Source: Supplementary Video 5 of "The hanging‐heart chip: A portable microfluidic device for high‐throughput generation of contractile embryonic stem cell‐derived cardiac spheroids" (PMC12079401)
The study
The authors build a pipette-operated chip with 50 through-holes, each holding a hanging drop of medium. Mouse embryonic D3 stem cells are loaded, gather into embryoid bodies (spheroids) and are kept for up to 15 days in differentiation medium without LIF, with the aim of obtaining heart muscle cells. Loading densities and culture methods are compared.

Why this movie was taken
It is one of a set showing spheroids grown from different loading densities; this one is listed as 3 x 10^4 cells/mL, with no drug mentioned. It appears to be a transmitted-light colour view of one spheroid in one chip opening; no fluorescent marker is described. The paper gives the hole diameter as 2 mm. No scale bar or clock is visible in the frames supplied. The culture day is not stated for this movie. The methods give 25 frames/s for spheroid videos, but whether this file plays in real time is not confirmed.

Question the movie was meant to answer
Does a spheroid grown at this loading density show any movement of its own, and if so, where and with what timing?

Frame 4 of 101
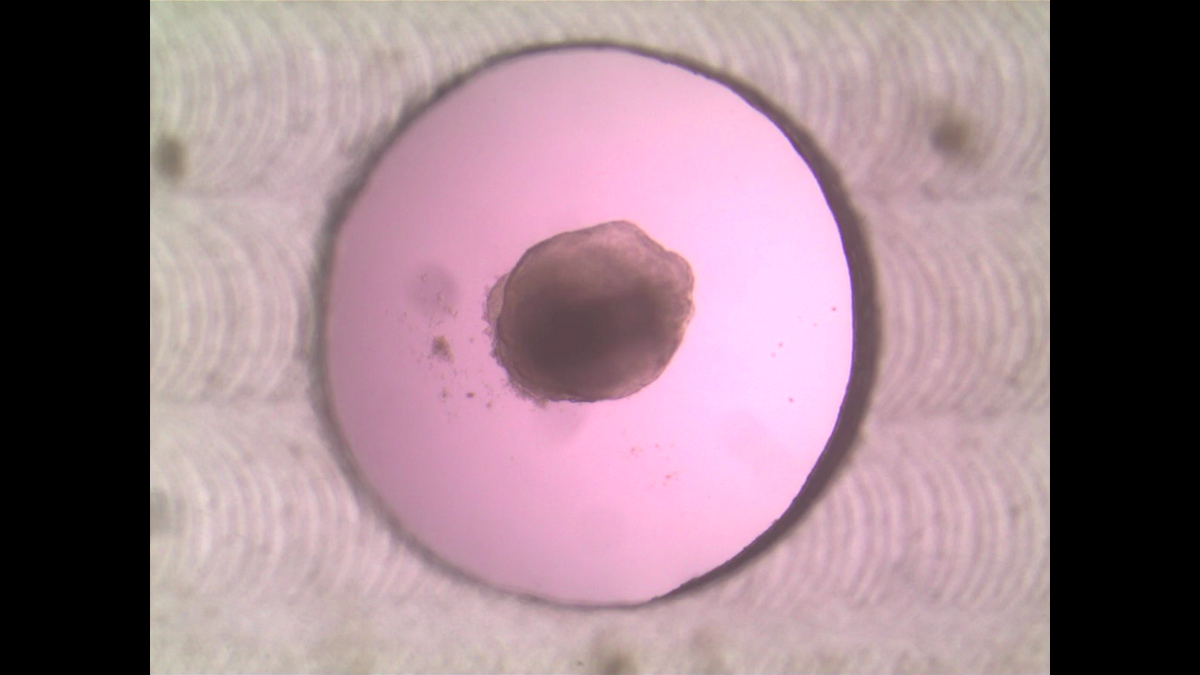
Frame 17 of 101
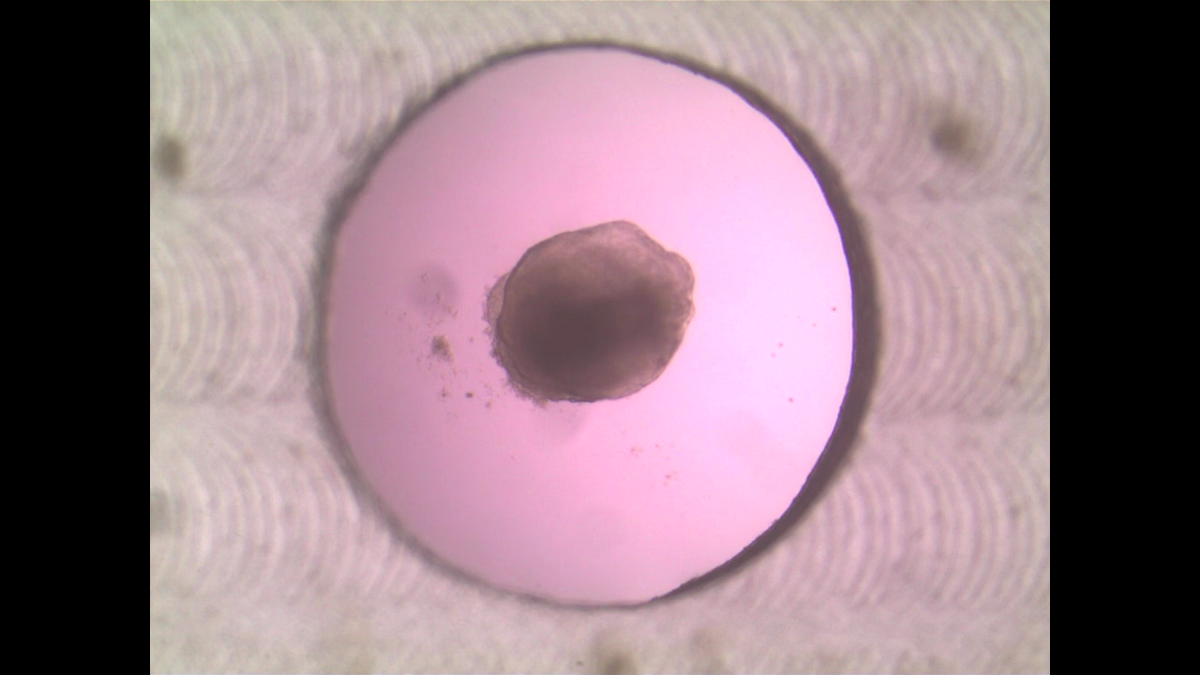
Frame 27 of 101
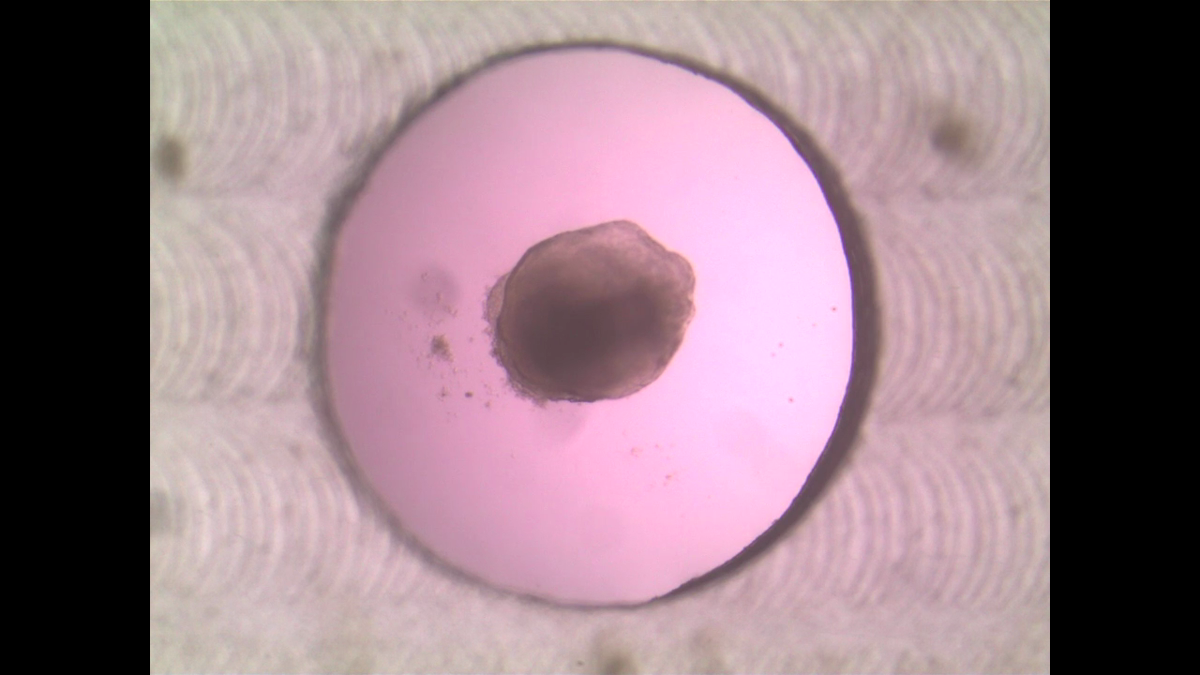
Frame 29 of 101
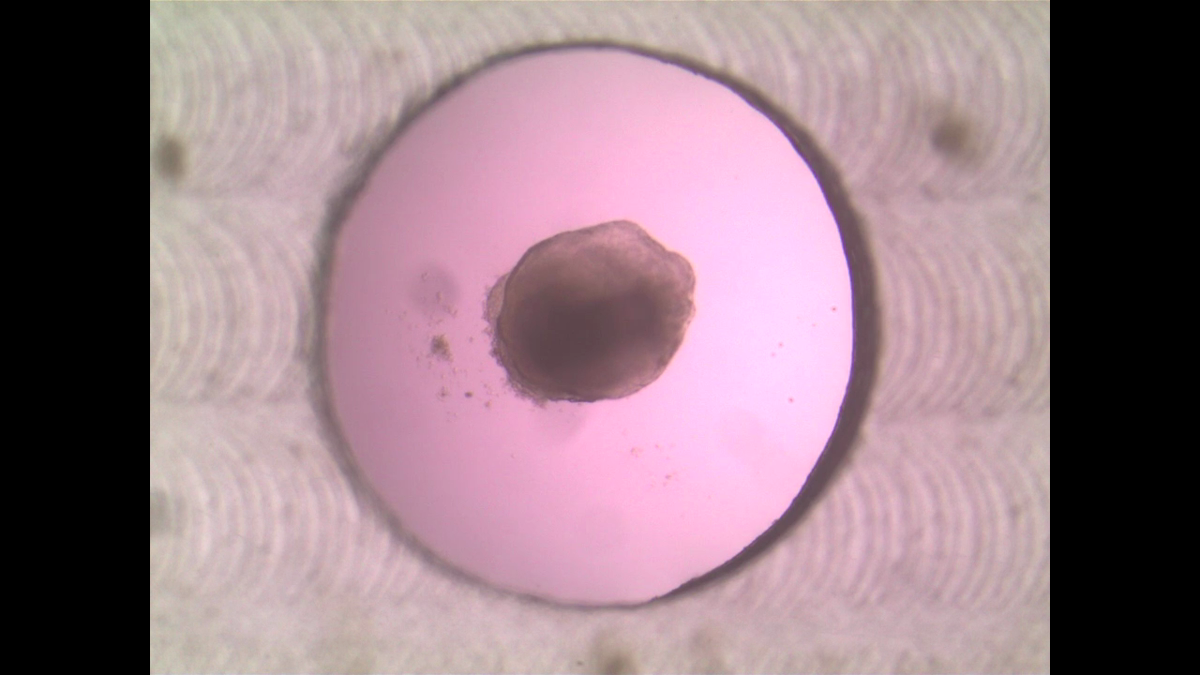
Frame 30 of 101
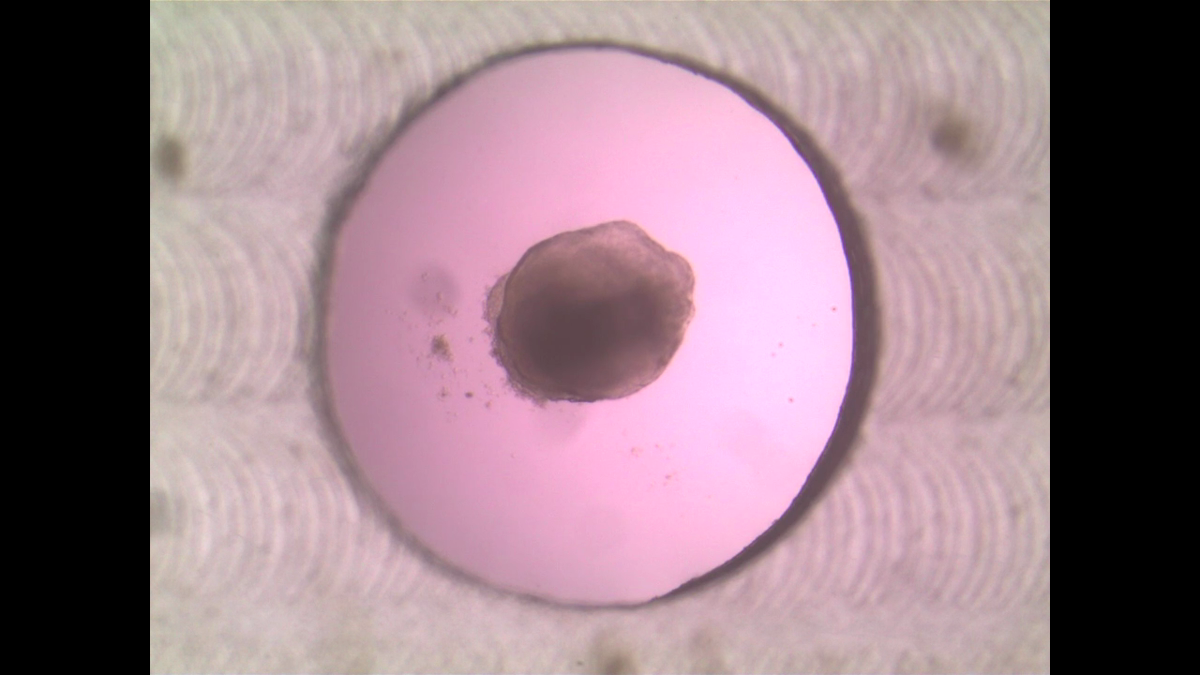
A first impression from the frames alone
Detached cells move about twice as far as the tissue end that should drive them, and do so selectively. In full beats the notes measure 7 to 8 µm for the shed cells against about 4 µm for the lobes and less at the neighbouring ragged margin, while particles below the tissue do not follow. Viscous flow driven by a moving wall normally weakens with distance, so simple drag by the visible margin should not amplify motion. The shed cells may be tied by matrix or DNA strands to a more mobile surface hidden at another depth, or they may ride on the curved drop surface as the spheroid deforms it. Either would make them a sensitive external reporter of a contraction hidden by the opaque tissue.

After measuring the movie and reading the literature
Some shed cells outswing the nearby spheroid edge
At each full beat of one mouse stem-cell spheroid, two small loose cells beside it swing about 7 to 8 µm, nearly three times as far as the closest visible edge but not twice as far as the most mobile lobe; what moves them has not been tested.

What moves the loose cells is not tested: the film is a top view, with no depth, no beads and no treatment. What can be counted is how far they move.

Two dark dots left of the spheroid swing 1.98 and 2.07 px, about 7 to 8 µm, in full beats. The nearest flank patch moves 0.71 px. Both dots exceed the largest of four margin patches in 11 of 11 full beats, and a cluster does too by a smaller factor. Centroids agree. Wall and dust are still, quiet frames give a near-null map, and an injected shift is read alike in cells and flank. So the excess over the visible neighbouring edge is real for these three.

The claim must be narrowed in four ways. The dots are not twice the lobe: that holds in 0 and 1 of 11 full beats, and they exceed the lobe at all in only 17 of 29 beats. Not every loose cell does it: the group at (432,280) exceeds its neighbour in 2 of 11. A particle below does respond, up in 9 beats and down in 8. And motion falls outward within the lower-left field, from 2.0 to 1.0 px, as drag predicts. The odd part is the step just beyond the outline.

The simplest reading is that the outline is not the driver. The cells probably lie lower, near the drop surface, where the paper draws cells settling, and hidden tissue moves the liquid or layer around them. A tether is a serious rival, because in this movie the cells turn with the tissue as one body. Ordinary bulk drag is another, and differs only in unmeasured depth.

The other movies divide. In the 9x10^4 movie the cells also move more than the margin, in the same frames as tissue width changes (r=-0.63, against at most 0.31 after time shifts), but they move away as the tissue narrows, and they drift further than the tissue turns. This argues against a tie to the visible edge. In the 6x10^4 movie the upper-right cells stay still while the margin moves, and the left cells do not follow the tissue's rotation. Three movies were not testable.

Beats last about one stored frame, so sizes and lags are undersampled. The five figures and the passages read do not report the effect; the supplement images could not be opened. The nearest opened paper uses particles bound to beating heart cells as reporters. What is left as new is loose cells outswinging the adjacent edge, in one spheroid. A side view, beads at known depth and an enzyme test would decide the cause.

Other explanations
1. Tether by matrix or DNA strands to a mobile hidden surface, about 22%. For: near-rigid turning with the tissue in this movie; dots and cluster move together (r about 0.98); Video 6 shows a strand. Against: no strand seen reaching these cells; Video 7 cells out-rotate the tissue and move opposite to its width. Not tested by enzyme.
2. Ordinary bulk drag by the tissue with no special layer, about 20%. For: outward decay; the weak two-way response of the particle below; Video 7 coupling in the same frame. Against: the step just beyond the visible margin. It differs from the best explanation only in depth and surface, which are unmeasured.
3. Refraction by a deforming drop surface, about 5%. It could explain the non-rotating particle below. Against: neighbouring tissue and cells differ 2.8-fold (inference that a smooth surface would shift them alike).
4. Focus, camera or tracking artefact, about 3%: static features still, null small, injection recovered; the small sharpness loss is the only measurement for it.

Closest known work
Nearest opened: PMC10428620 (keyword passages). Janus microparticles bound to Cx43 on hiPSC-cardiomyocyte cultures move with the beat and report rhythm. Same: particles as an outside reporter of beating. Different: deliberately bound to the cells. Left as new: unbound-looking cells moving more than the adjacent visible edge, in one movie.
PMC8313529 (opened, keyword passages): beating energy of compressed cardiac spheroids read from a spring; contact readout, no particles in the passages returned.
PMC5618030 (search opening only): optical tracking of beating cardiac organoids. PMC6272923 (search opening only): related hanging-drop embryoid-body chip.
Seven searches returned no report of loose cells outswinging a spheroid margin; they match titles and abstracts only, so absence is weak evidence.

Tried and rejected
Camera or chip motion (and 43 for Video 7). Tracking bias. Rigid co-rotation as proof of a tether: strong here, contradicted in Video 7, so not used as proof. 'Not beat-locked' for Video 7, my earlier wording: the cells are locked to tissue width in the same frame, with opposite sign. The first dense-flow run returned no output and was replaced by a check. Radial edge profiles were uneven because the mask missed the pale upper lobe; not relied on. Whole-region scores could not find beats in the other movies and were replaced by displacement modes. The particle at (512,456) could not be tracked.

